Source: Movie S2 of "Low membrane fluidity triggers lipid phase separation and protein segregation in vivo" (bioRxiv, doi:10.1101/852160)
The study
The authors change the fatty acid composition of living Escherichia coli and Bacillus subtilis, and so the fluidity of their membranes, and examine what this does to the cells and their membranes. The E. coli strain used here, fabA(Ts), is temperature-sensitive: at non-permissive temperatures it becomes depleted of unsaturated fatty acids, which promote fluidity.

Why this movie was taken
To follow a membrane protein in growing cells during depletion. The cells carry ATP synthase (an abundant inner membrane protein complex) with its a subunit fused to mNeonGreen (a-mNG), expressed from the chromosome. Top row: cells kept at permissive 30°C. Bottom row: cells moved from 30°C to non-permissive 40°C. Columns: DIC (cell outlines), a-mNG fluorescence (grey), and merge (a-mNG in green on DIC). Only the merge fluorescence was deconvolved. Cells were grown at 30°C, then put on time-lapse slides with the same medium. One frame every 5 min for 150 min (0 to 150 min, clock printed). A scale bar is drawn; its length is not given in the available text.

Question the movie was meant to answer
How is the labelled ATP synthase distributed in the cells over time at each temperature?

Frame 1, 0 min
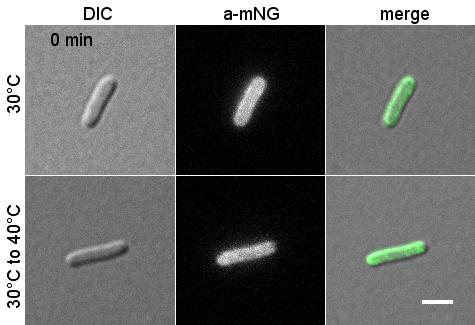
Each E. coli cell here is enclosed by an inner membrane whose phospholipids form a two-dimensional fluid, in which ATP synthase normally sits and diffuses. The complex lets protons flow back into the cytoplasm between its a subunit and the rotating c-ring, and uses that flow to make ATP. The a-mNG fusion therefore reports where the membrane-embedded part of the enzyme is, though not whether it is working. FabA is needed to introduce the cis double bond into growing fatty acids, and the kinked chains that result keep lipids from packing tightly. When FabA(Ts) fails at 40°C, existing unsaturated lipids should persist but be diluted as the cell grows and adds mostly saturated ones, so any effect should build gradually. The experiment asks whether the enzyme stays dispersed as the membrane loses fluidity, or is sorted into remaining fluid regions.

At the start, both cells are intact single rods without an obvious division constriction. ATP synthase occupies the whole length of each, poles included, with no large empty zones, as expected of a fluid, well-mixed membrane made at 30°C. The lower cell is slightly brighter toward one end. The fine mottling is probably mostly camera noise, accentuated by deconvolution in the merge, so I would not read it as protein clusters.

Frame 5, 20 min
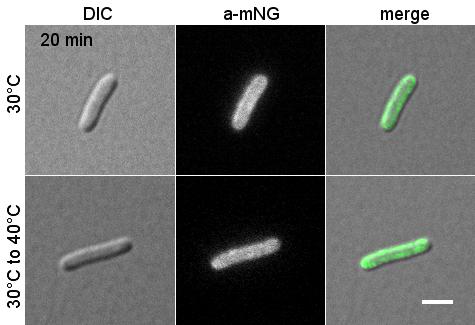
Both cells elongate without dividing, and ATP synthase stays spread along their full length, so there is no sign yet that membrane proteins are being sorted. The cell at 40°C lengthens by roughly 15-20% and the 30°C cell by roughly 10%, so the shifted cell is still building envelope, perhaps faster because warmth speeds metabolism. One cell per condition makes that comparison tentative.

That growth also suggests why little has changed. If width is constant and unsaturated fatty acid synthesis stopped at once, adding about one sixth more membrane would dilute the old unsaturated lipids only to around 85% of their starting share. The jump to 40°C itself also loosens lipid packing, probably offsetting this early loss. The a-mNG signal reaches both poles without persistent gaps; small bright patches come and go between frames, so they are not stable domains. Neither cell shows a clear division constriction.

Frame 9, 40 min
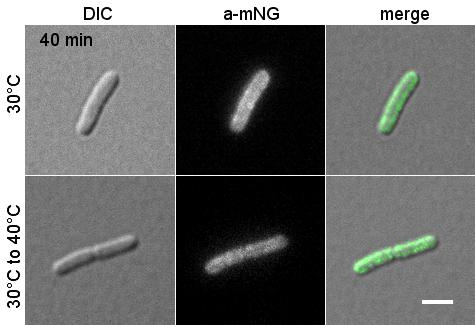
The 40°C cell has now begun dividing: a notch at midcell, absent at 35 min, indicates that the envelope is being drawn inward. In E. coli this takes an FtsZ ring tethered to the inner membrane by FtsA and ZipA, plus septal wall synthesis by membrane-embedded enzymes, so this machinery probably still assembles and works. The cell also lengthened by roughly 20%, against a little over 10% at 30°C, where no constriction shows yet.

By the earlier dilution reasoning, about 40% total growth would leave old unsaturated lipids at roughly 70% of their starting share, apparently still enough for a mixed membrane. ATP synthase still reaches both poles and both future daughters, without a large cleared zone. The a-mNG signal at 40°C is dimmer and grainier by 40 min. Early clustering is possible, but bleaching, dilution by growth or noise sharpened by deconvolution could explain it, and the 30°C merge is grainier too.

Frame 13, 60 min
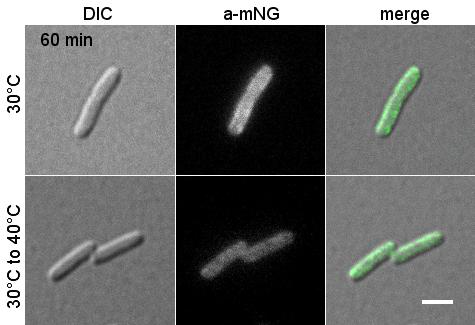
The shifted cell completes its division, so at 40°C the envelope machinery still works through constriction and daughter separation. The midcell cleft deepens by 45 min, the pair kinks at 50 min, and by 60 min the new poles have slipped past each other. Septal wall cleavage has therefore probably freed the daughters, and their elongation against each other pushes them out of line. Their combined length is up by roughly a quarter. By the earlier dilution reasoning, old unsaturated lipids may be near 55-60% of their starting share.

ATP synthase extends through both daughters and into the new poles, with no lasting cleared zone, which weakens the earlier hint of clustering. Its signal keeps fading at 40°C, and the total over both daughters is roughly 15-20% below its 40 min level, so spreading over more membrane is not the whole cause. Fluorescent label is being lost or dimmed faster than it is replaced, perhaps through bleaching, slower synthesis or focus drift. At 30°C the total still rises slightly. The 30°C cell elongates by about 15%, with a faint midcell waist or bend but no clear division.

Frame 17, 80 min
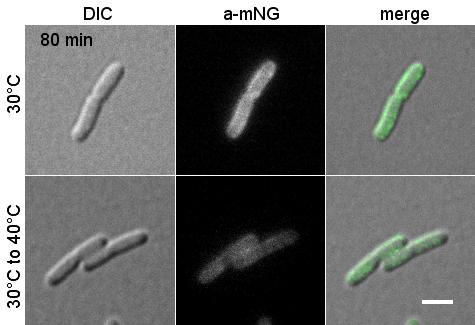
The shifted daughters keep growing rapidly, each lengthening by roughly 25-30%, so lipid and wall synthesis have not yet visibly stalled at 40°C. Because they elongate against each other, their new poles slide further past, and the cells now lie partly side by side. By the earlier dilution reasoning, old unsaturated lipids may be down to about 45% of their starting share.

ATP synthase nevertheless remains spread through both daughters, with no stable cleared zone. The raised a-mNG signal where they overlap is probably the summed glow of two adjacent cells rather than recruitment to the new poles. The deconvolved merge is patchy, but the raw signal is so faint that small domains could be neither confirmed nor excluded.

The 30°C cell now begins dividing: its midcell notch is clear by 75 min and deeper at 80 min, roughly 35-40 min later than at 40°C. The ATP synthase outline narrows there too, as expected when the inner membrane is drawn in, while both halves stay evenly labelled.

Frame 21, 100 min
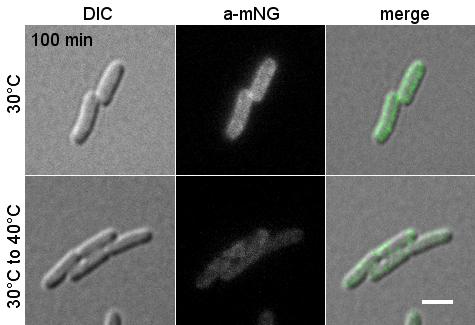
The 40°C daughters keep growing and at least one starts a second round of division, so division machinery in their increasingly saturated membranes still works. Each lengthens by roughly a quarter. The left daughter gains a midcell notch by 90 min, about 50 min after its mother's. The other develops a sharp kink near midcell, where constriction may be starting but is hard to see against its sister. By the earlier dilution reasoning, old unsaturated lipids are perhaps 35-40% of their starting share.

ATP synthase still extends along both daughters and into their poles. Its raw signal looks more uneven at 95-100 min, with a darker spot near the notch, but this lies at the boundary between the cells and is probably a gap, since DIC shows a small bright opening there. Sorting into fluid domains is possible, not shown.

The 30°C cell completes division: its halves kink apart, then the new poles slip past each other by 95-100 min. The a-mNG brightening at their junction around 90-95 min probably reflects two new polar membranes pressed together rather than recruitment. The total 30°C signal stops rising after about 90 min, making bleaching a plausible contributor at both temperatures.

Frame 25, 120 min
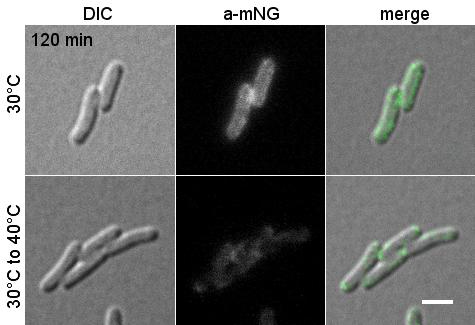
ATP synthase at 40°C now loses its even spread, the first lasting sign of sorting. From about 105-110 min, a-mNG is concentrated at the free outer pole of the lower-left cell and at the far pole of its sister, with weaker stretches between, and these patches recur. By 120 min the stretch just behind the free pole has only about half the pole's signal. Overlap cannot explain a free pole, and uniform bleaching would not redistribute label. Probably saturated lipids are packing into gel-like areas that exclude the enzyme, leaving it in remaining fluid membrane; in Bacillus subtilis, peptide-induced lipid demixing also excludes ATP synthase from the peptide-rich domains (PMC5343580). The inner half of the long bent cell dims in its middle too, but its distal half still looks even, as does the visible end of another 40°C cell at the edge, so sorting is not uniform.

The left daughter has divided by about 105 min and its halves slip apart; whether a septum has closed at the long cell's kink cannot be seen. Growth slows to roughly 15-20%, perhaps because stiffening membrane hampers envelope synthesis; old unsaturated lipids may be near 30%.

The 30°C sisters lengthen by roughly 10% and slide past each other. ATP synthase remains dispersed, apart from a bright contact zone, probably overlapping membranes.

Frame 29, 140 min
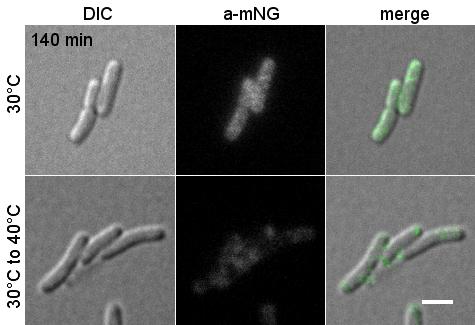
One of the 40°C cells lyses: between 130 and 135 min the inner half of the long bent cell abruptly loses its DIC contrast, leaving a faint ghost. Cytoplasm has probably escaped through a ruptured envelope; focus loss is unlikely because its neighbours stay sharp. Membrane stiffening, or weak boundaries between gel and fluid areas, could have promoted rupture, but one cell cannot establish the cause.

The outer half stays intact and ends in a clean pole at the former kink, so a septum had probably sealed there before the rupture. ATP synthase remains along the ghost in nearly the pattern it had just before, brighter toward both ends and dim between, as expected of a protein anchored in membrane. The uneven pattern therefore came before lysis rather than from it.

Sorting spreads among the survivors. From about 130 min the outer cell, previously even, loses a-mNG from a stretch behind its distal half, which keeps nearly twice as much signal by 140 min; the middle cell keeps its bright far pole. Growth is uneven: the lower-left cell lengthens by about 15%, the middle one apparently little.

At 30°C, ATP synthase stays dispersed while the lower cell constricts at midcell, about 60 min after its mother.

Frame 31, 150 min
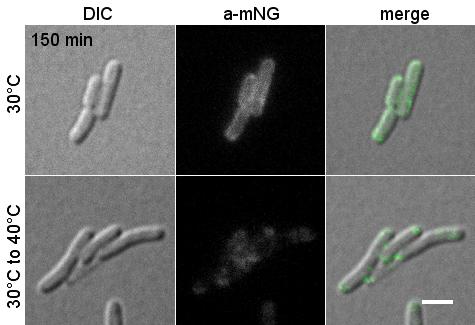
ATP synthase at 40°C stays sorted rather than remixing: a-mNG persists at the lower-left cell's free pole, the middle cell's far pole and the outer cell's distal end. The dim stretch in the outer cell deepens to little more than a third of its brighter part. This persistence fits fluid pockets trapped among gel-like saturated lipids, though the movie does not image lipids directly. The middle and outer cells barely lengthen, while the lower-left one adds roughly 5-10% and bends, so growth is faltering unevenly.

The lysed cell remains a ghost whose a-mNG is held in a few compact spots, clearest at its free end; those touching neighbours are harder to assign. Since this unevenness was there before rupture, patches can outlast the cytoplasm and presumably metabolism, as lipid packing would allow, although collapse of the membrane may have made them more compact.

At 30°C, the lower cell's halves separate further and their junction kinks, so division is probably complete. Its a-mNG now traces the cell outlines, probably because focus reached mid-cell, confirming envelope localization. Along these cells the signal away from the tips stays within roughly 30% of its maximum, so merge specks in this single frame are not stable domains. ATP synthase thus stays dispersed at 30°C, but segregates at 40°C after about 105 min.

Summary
ATP synthase sits in the inner membrane, where lipid fluidity lets it diffuse and mix. At 40°C, FabA(Ts) fails, so growth should dilute the existing unsaturated lipids with mostly saturated ones. This predicts a delay, which the movie shows. The shifted cell kept elongating, constricted by 40 min and separated by 60 min, with a-mNG still reaching both poles. Its daughters grew quickly; one was notched by 90 min and divided by about 105 min, and the other had probably divided before half of it lysed between 130 and 135 min. The enzyme first looked lastingly uneven at about 105-110 min, when, estimated from growth alone, old unsaturated lipids were perhaps a third of their starting share. Elongation then slowed unevenly, and patches persisted to 150 min. Gel-like saturated areas excluding the enzyme into remaining fluid membrane is the likely mechanism, but lipids were not imaged. At 30°C, cells grew more slowly, divided at about 80-100 min and again, in one daughter, by about 150 min, and kept ATP synthase dispersed.

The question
At 30°C, ATP synthase stays spread around the cell envelope throughout; bright contact zones, as at 120 min, are probably overlapping membranes. At 40°C, it is similarly spread through 80 min, looks less even at 95-100 min, and is segregated into patches from about 105-110 min. The free pole of the lower-left cell and the far pole of the middle cell show this best at 120 and 150 min; the outer cell is still even at 120 min but patchy from about 130 min. By 150 min its signal dips to little more than a third of its maximum, against about 70% or more at 30°C. In companion single-molecule tracking from the same study, ATP synthase tracks fill a wild-type cell after 120 min at 40°C but cluster in separated patches in fabA(Ts), so heat alone is unlikely. The answer is partial: the late contrast is clear, but the 40°C signal is faint, having lost about half its total, the merge is deconvolved, cells touch, and each condition follows one lineage. The visible end of a second 40°C cell stays evenly labelled, though too little of it is in view to judge.

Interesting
1. Several patches lie at cell ends. The last fluid membrane may collect at curved poles, or the nucleoid may bias where domains settle. Low to moderate confidence in the pattern, since cell overlap hides much of the interior and the companion tracks also show patches along the cell; low in the cause. Test: map patches in many isolated cells with a fluidity-sensitive dye and DNA stain, including cells reshaped into spheres.

2. The lysed cell's ghost retains a-mNG patches in nearly the pattern it had before rupture, so they probably did not arise from collapse and may be held by lipid packing without metabolism. Loss of the cell body is clear; the interpretation rests on one cell. Test: depolarize or permeabilize depleted cells, then measure a-mNG mobility by photobleaching recovery, and count lysis with a permeability dye.

3. Division continues well into depletion, while slower elongation roughly coincides with sorting. Growth machinery may tolerate stiffening until a threshold, or crowding and nutrients may limit growth. Low to moderate confidence. Test: measure lipids, growth and FtsZ together, with fabA⁺ cells at 40°C and unsaturated fatty acid rescue.

